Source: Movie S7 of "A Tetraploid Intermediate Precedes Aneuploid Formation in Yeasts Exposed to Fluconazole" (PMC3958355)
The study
The authors expose growing cultures of Candida albicans, a budding yeast that is generally diploid, to the antifungal fluconazole, which blocks ergosterol synthesis. They follow cell shape, DNA content and division by flow cytometry and live microscopy, asking whether the drug causes changes in chromosome number or only selects for them.

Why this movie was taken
It follows the division of one budded cell from a drug-exposed culture. Left panel: transmitted light (the paper uses DIC or phase contrast), showing cell outline and bud. Right panel: fluorescence of the same field. Green is Tub1-GFP (microtubules, spindle) and red is Nop1-RFP (nucleolus); these labels are given for the companion movies and assumed here. Methods for time-lapse imaging: microfluidic chamber, fluconazole 10 µg/ml, five z-planes 0.5 µm apart, every 5 min; the interval between the 28 movie frames is not stated. No clock or scale bar is visible in the frames shown.

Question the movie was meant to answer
How do the spindle and nucleolar signals behave, and where do they go, as this cell divides?

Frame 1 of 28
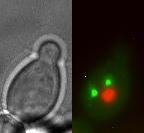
This is a Candida albicans mother cell growing a bud, in a culture exposed to fluconazole, which blocks ergosterol synthesis and so disturbs the membrane. In yeasts the nuclear envelope stays intact through mitosis. Spindle pole bodies embedded in it duplicate once per cycle and nucleate a short spindle, which aligns with the bud neck and elongates to send one chromosome set into the bud. Tub1-GFP should report the microtubules and Nop1-RFP the nucleolus, the rDNA-bearing part of the nucleus, which normally divides late in anaphase. The movie tests whether spindle number, nuclear division and budding stay matched under the drug, since a mismatch could change chromosome number.

The cell is budded but has not sent nuclear material into its bud: the bud is small and holds neither a tubulin focus nor nucleolar signal. The mother has one compact, undivided nucleolus and two separate tubulin foci, one close against the nucleolus and one to its side, with no visible microtubule bar joining them. A normal cell at this stage would usually show one focus or short bar. The foci may be two pole bodies or two short spindles, suggesting extra poles, but the separated poles of one spindle with a faint or out-of-focus midzone, or two nuclei, remain possible. Later frames should distinguish these.

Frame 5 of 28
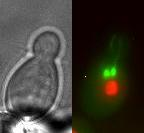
The cell is bringing its nucleus up toward the growing bud, and both tubulin foci travel with it. The bud has enlarged. Thin Tub1-GFP fibres now run from near the foci through the neck and curve inside the bud; these are probably cytoplasmic microtubules, which in budding yeasts orient and pull the nucleus through cortical motors and actin-linked guidance. The foci and nucleolus both lie nearer the neck, the nucleolus by about a quarter of its starting distance, but neither has entered the bud.

The two foci do not behave like the ends of one lengthening spindle. They draw together, show briefly as a single spot, lie apart again with one over the nucleolus, then end up side by side. This makes one stretched anaphase spindle less likely and favours two independently moving pole bodies or short spindles; the foci are at times slightly elongated, as short spindles would be. The single spot is no larger or brighter than one focus alone, so its partner had probably left focus rather than merged with it. Nop1-RFP remains one undivided mass, so there is no sign of nucleolar segregation, and one shared nucleus or two closely apposed nuclei both remain possible.

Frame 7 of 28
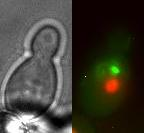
The mother still holds its nuclear material just below the neck while the bud keeps growing and lengthening. This is the normal order for this yeast: in the paper's no-drug control movie the bud also enlarges greatly while the nucleolus stays in the mother. Nop1-RFP remains one compact mass on the mother side, with no sign of anaphase segregation. The unusual feature is the number of tubulin structures, since the control carries only one.

The two tubulin structures first lie side by side as short, differently tilted bodies, which looks more like two short spindles than two bare poles, though they are near the resolution limit. Then only one stays sharp, an oblong body next to the nucleolus with about the same tilt as its predecessor, while a faint, diffuse Tub1-GFP haze is left where its partner was. The partner has most likely moved out of the imaged planes, since the haze looks like out-of-focus light; disassembly is possible, and fusion is less likely because the remaining body did not grow. If it reappears, that would favour a move in depth. Bud microtubules are now barely detectable, consistent with dynamic cytoplasmic microtubules or loss of focus.

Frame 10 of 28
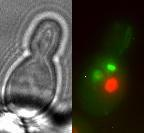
The cell still holds two separate tubulin structures in the mother while its bud lengthens, so it remains before anaphase. The partner that had faded to haze is back beside the nucleolus as a soft, round body, while the other lies nearer the neck as a sharp oblong, about as short as before. Both were blurred in between, so the disappearance was probably movement in depth or focus drift; disassembly and fusion are now less likely. Two short, unlengthened structures fit two pre-anaphase spindles, though a bare pole cannot be excluded for the rounder one.

Nop1-RFP stays one undivided mass in the mother. The returning body has a faint Nop1-like tint, but its sharp partner shows the same rise, as do tubulin foci in earlier frames, so this is probably Tub1-GFP spilling into the other channel and not a second nucleolus. Two spindles beside a single nucleolus lean toward one shared nucleus, but two apposed nuclei are not excluded.

A faint Tub1-GFP fibre again runs along one side of the bud, probably a cytoplasmic microtubule that could help guide a spindle toward the neck. Nothing nuclear has visibly entered the bud.

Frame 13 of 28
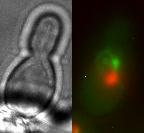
The cell is drawing its nuclear material closer to the neck without dividing it, while the bud keeps lengthening. The single Nop1-RFP mass has moved a little toward the bud but stays compact and whole, so nucleolar segregation has not begun.

Both tubulin structures blur into broad, partly ring-like haze, and then one returns as a short oblong just below the neck, touching the nucleolus. It now points roughly along the mother–bud axis, whereas the sharp body seen before lay almost across it. If it is the same structure, this is probably a pre-anaphase spindle being oriented, perhaps by the cytoplasmic microtubule briefly glimpsed again in the bud. Its partner remains a faint ring beside it, also closer to the neck. Because the rings look like out-of-focus light, the spread is not good evidence of spindle elongation or disassembly.

No second Nop1 mass has appeared beside the partner, so the two structures still seem to share one nucleolus, though defocus could hide another.

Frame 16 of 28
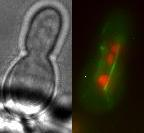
The cell has entered anaphase with two spindles at once, settling the earlier doubt: the pair of tubulin structures was not the two poles of one spindle. They first resolve as two Tub1-GFP bars with brighter ends, implying four poles, that flank the nucleolus and point into the same neck. Both then lengthen into the bud almost together, so they probably respond to a shared cell-cycle signal. One more than doubles its length and thins, as expected when midzone microtubules slide apart. The other ends as a faint track with a spot in the bud; defocus or early disassembly could explain this.

Nop1-RFP broadens, stretches toward the bud, then resolves into a large mass in the mother and two smaller ones in and at the neck. The rDNA is therefore probably segregating, still unequally. The two leading masses could be one portion from each spindle or a single strand that looks beaded. Without a nuclear-envelope marker, one shared nucleus or two remains undecided, as does chromosome balance.

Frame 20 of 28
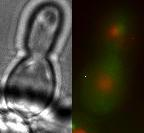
Both spindles have now carried nucleolar material into the bud, so this one budding event has produced two segregations. Nop1-RFP stretches in the mother, then resolves into four masses, two well apart in the bud and two end to end in the mother. This favours one leading portion per spindle over a single beaded strand, and the apparently single mother mass probably held two overlapping portions.

At the same time, long thin Tub1-GFP bundles cross or converge at the neck, consistent with late-anaphase spindles. Their splayed ends, at the mother's far side and near the neck, are probably cytoplasmic microtubules growing from the poles. The overlap prevents tracing each pole to its partner.

Only one soft Nop1 mass per compartment and diffuse tubulin then remain, but the cell outline changes too, pointing to a focus shift; neither nucleolar fusion nor spindle disassembly can be concluded. If each compartment keeps two sets, the mother and bud would each be binucleate or, should the sets join, have raised ploidy.

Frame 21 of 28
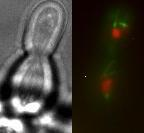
The cell is still late in mitosis, with leading spindle poles now deep in the bud. The bud holds two tubulin structures, a spot and a short bar, on the tip side of its nucleolar material, with faint fibres reaching toward the tip. This fits two leading poles with their cytoplasmic microtubules, one delivered by each spindle.

The long Tub1-GFP bundles that met at the neck are not visible; only faint haze remains there, with thin fibres between the mother's nucleolus and the neck. These could be parts of thinned spindles or new cytoplasmic microtubules. Fine structures in the bud are sharp again, but the cell outline shows a different focal plane from before, so the spindles may lie outside the imaged depth and their disassembly cannot be concluded.

Only one Nop1-RFP mass is clear in the bud. The faint Nop1-like signal by the second pole mostly follows the tubulin bar and may be channel spill, so the second nucleolar portion is not resolved here; it could overlap the first or lie at another depth. The mother shows one elongated Nop1 mass, perhaps two overlapping portions, and only one clear pole at its far side; its expected partner is not resolved. No septum is evident.

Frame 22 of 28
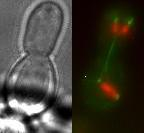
The cell now shows the full result of its double mitosis: two poles and two nucleolar portions in the bud, and two poles in the mother. In the bud, two Nop1-RFP masses are resolved side by side where only one was clear before, and each has its own Tub1-GFP focus with a short fibre toward the tip. This supports separate portions, with overlap or defocus having hidden one. In the mother, the missing fourth pole is now visible, so a focus sits at each end of the elongated Nop1 mass, which probably contains two portions end to end.

A thin Tub1-GFP fibre spans the neck, from the bud's nucleolar material almost to the mother's neck-side pole. At least one spindle may therefore persist as a thinned late-anaphase bundle, although a cytoplasmic microtubule could look similar. The second spindle's midzone is not visible, so it may have disassembled first or lie out of focus. Cytokinesis is not yet evident.

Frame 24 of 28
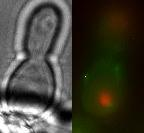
The bud keeps its two nucleolar portions distinct, and the pair swings round before the view blurs. The two Nop1-RFP masses, which lay side by side across the bud, turn by roughly 50 degrees until one lies nearer the tip and the other nearer the neck. The gap between them looks about a third wider, but only as wide as when the four masses first resolved, so this could be tilt seen in projection and is not good evidence that they are moving apart. Two clear lobes argue against one merged nucleolus, but a pair that turns together could lie in two neighbouring nuclei or in one shared nucleus. The mother's Nop1 mass turns toward the mother–bud axis and looks shorter, probably because its two portions overlap more in projection.

The thin Tub1-GFP fibre still crosses the neck and swings with the mother's neck-side pole. It is therefore probably anchored there, either as a late spindle remnant or as a cytoplasmic microtubule; the bud end still reaches no clear pole.

Then the fibre and poles disappear, leaving one round Nop1 mass in the mother and a faint haze in the bud. The cell outline thickens at the same time, so defocus explains this better than spindle disassembly or nucleolar fusion. No septum is evident.

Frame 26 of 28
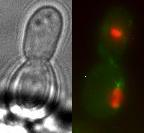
The cell is now finishing mitosis, and its microtubules are shifting from spindles to short cytoplasmic arrays. As focus returns, the continuous Tub1-GFP fibre across the neck has been replaced by short, faint pieces in and near it. The mother's neck-side pole first carries a short fibre toward the neck and then a small V of fibres, which suggests an aster. The last spindle has therefore probably broken down, although a faint midzone could be missed.

The bud's two Nop1-RFP masses reappear touching, then show as one brighter, compact oblong, while the tubulin focus beside them fades. Fusion is possible, but two portions lined up in depth explain this equally well, since the pair has already been seen to turn. The mother's elongated, faintly two-lobed mass still fits two portions end to end.

A thin dark line now crosses the neck in transmitted light. It may be a septum, which would leave two sets on each side, but the focal plane has also changed, so cytokinesis is not established.

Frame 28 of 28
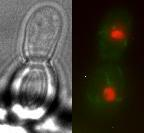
The cell is probably completing cytokinesis, sealing the mother and bud into compartments that each received material from two spindles. The line across the neck has become a distinct paired boundary, and the diffuse Tub1-GFP signal, continuous through the neck one frame earlier, now has a gap there. Together these support a septum more strongly than before, although the focus also changed and complete closure is unproven. No spindle crosses the neck; short, scattered fibres on both sides, including one from the mother's nucleolus toward the neck, fit interphase cytoplasmic microtubules.

The mother's Nop1-RFP mass first keeps a tubulin focus at each end, then shifts toward the neck and becomes compact, while the bud keeps one broad oblong mass. The paired portions may have joined or may overlap in projection. Each cell would then hold either two nuclei or one of raised ploidy. A cell with two spindles already carried extra poles, and probably extra chromosome sets, when it entered mitosis, so a two-and-two split would pass that raised content to both cells and not create it. These markers cannot show chromosome number or balance.

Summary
In budding yeast, a spindle normally forms in the mother, aligns with the neck and elongates so that one chromosome set enters the bud. This fluconazole-exposed *C. albicans* cell did so with two spindles and one bud. Times are frame numbers, as the interval is not stated. In frames 1–13, the mother held two Tub1-GFP structures beside one apparent Nop1-RFP nucleolus, both moving toward the neck while the bud grew. In frames 14–16, both structures showed as bars and elongated into the bud almost together, and Nop1-RFP began to segregate. In frames 18–19, four nucleolar masses resolved, two on each side of the neck. By frame 22, two poles lay in the bud and two in the mother, with one thin fibre still spanning the neck. By frame 26, short cytoplasmic arrays had probably replaced the spindles. By frame 28, a probable septum separated the cells, each holding one compact nucleolar mass, either joined or overlapping portions.

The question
The movie answers this partly. It clearly shows two spindles elongating through one neck (frames 14–19), with two poles in the bud and two in the mother afterwards (frame 22), as expected if each spindle delivered one pole, although single poles cannot be traced through the crossing. Nucleolar material follows: four masses resolve by frame 19, and the bud's two portions are again distinct in frames 22, 23 and 25. The mother's two portions are less clear later, appearing as one elongated mass with a pole at each end. The movie does not show whether the sets began in one nucleus or two, whether they joined by frame 28, or whether chromosomes were shared equally. Defocus hides several steps, including in frames 20, 21 and 24.

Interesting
Both spindles entered anaphase almost together (frames 14–16), but only one fibre still crossed the neck in frames 22–23. A common cytoplasmic signal could trigger anaphase, with breakdown controlled at each spindle. I am fairly confident of the synchrony, but less so of the staggered breakdown, since defocus could hide a bundle. Tagged securin and a midzone marker such as Ase1, imaged through full depth, would test this.

What is unusual here is the number of spindles, not the timing of bud growth. The bud became long while all nucleolar material stayed in the mother (frames 1–13), but the no-drug control (Movie S2) does the same with one spindle, so no checkpoint delay need be invoked. In companion Movie S8, two spindles also begin beside one nucleolar mass, yet the bud receives one Nop1 portion and the mother keeps two. Whether one or both spindles enter the neck may decide this, perhaps through their cytoplasmic microtubules; that is a guess. Counting outcomes against spindle orientation in many two-spindle cells, with and without dynein or Kar9 function, would test it.

Two spindles flanked one apparent nucleolus, and each cell ended with one compact mass (frames 10 and 28). An even split would hand an already raised DNA content to both cells; it would not itself double it. In other fluconazole-treated cells, failed separation leaves paired nuclei, some of which collapse into one tetraploid nucleus (PMC3958336), so this cell may have had such an origin, which the movie does not show. Confidence about joining here is low because of overlap; a nuclear-envelope marker and tagged chromosomes, followed through the next cycle, would decide.

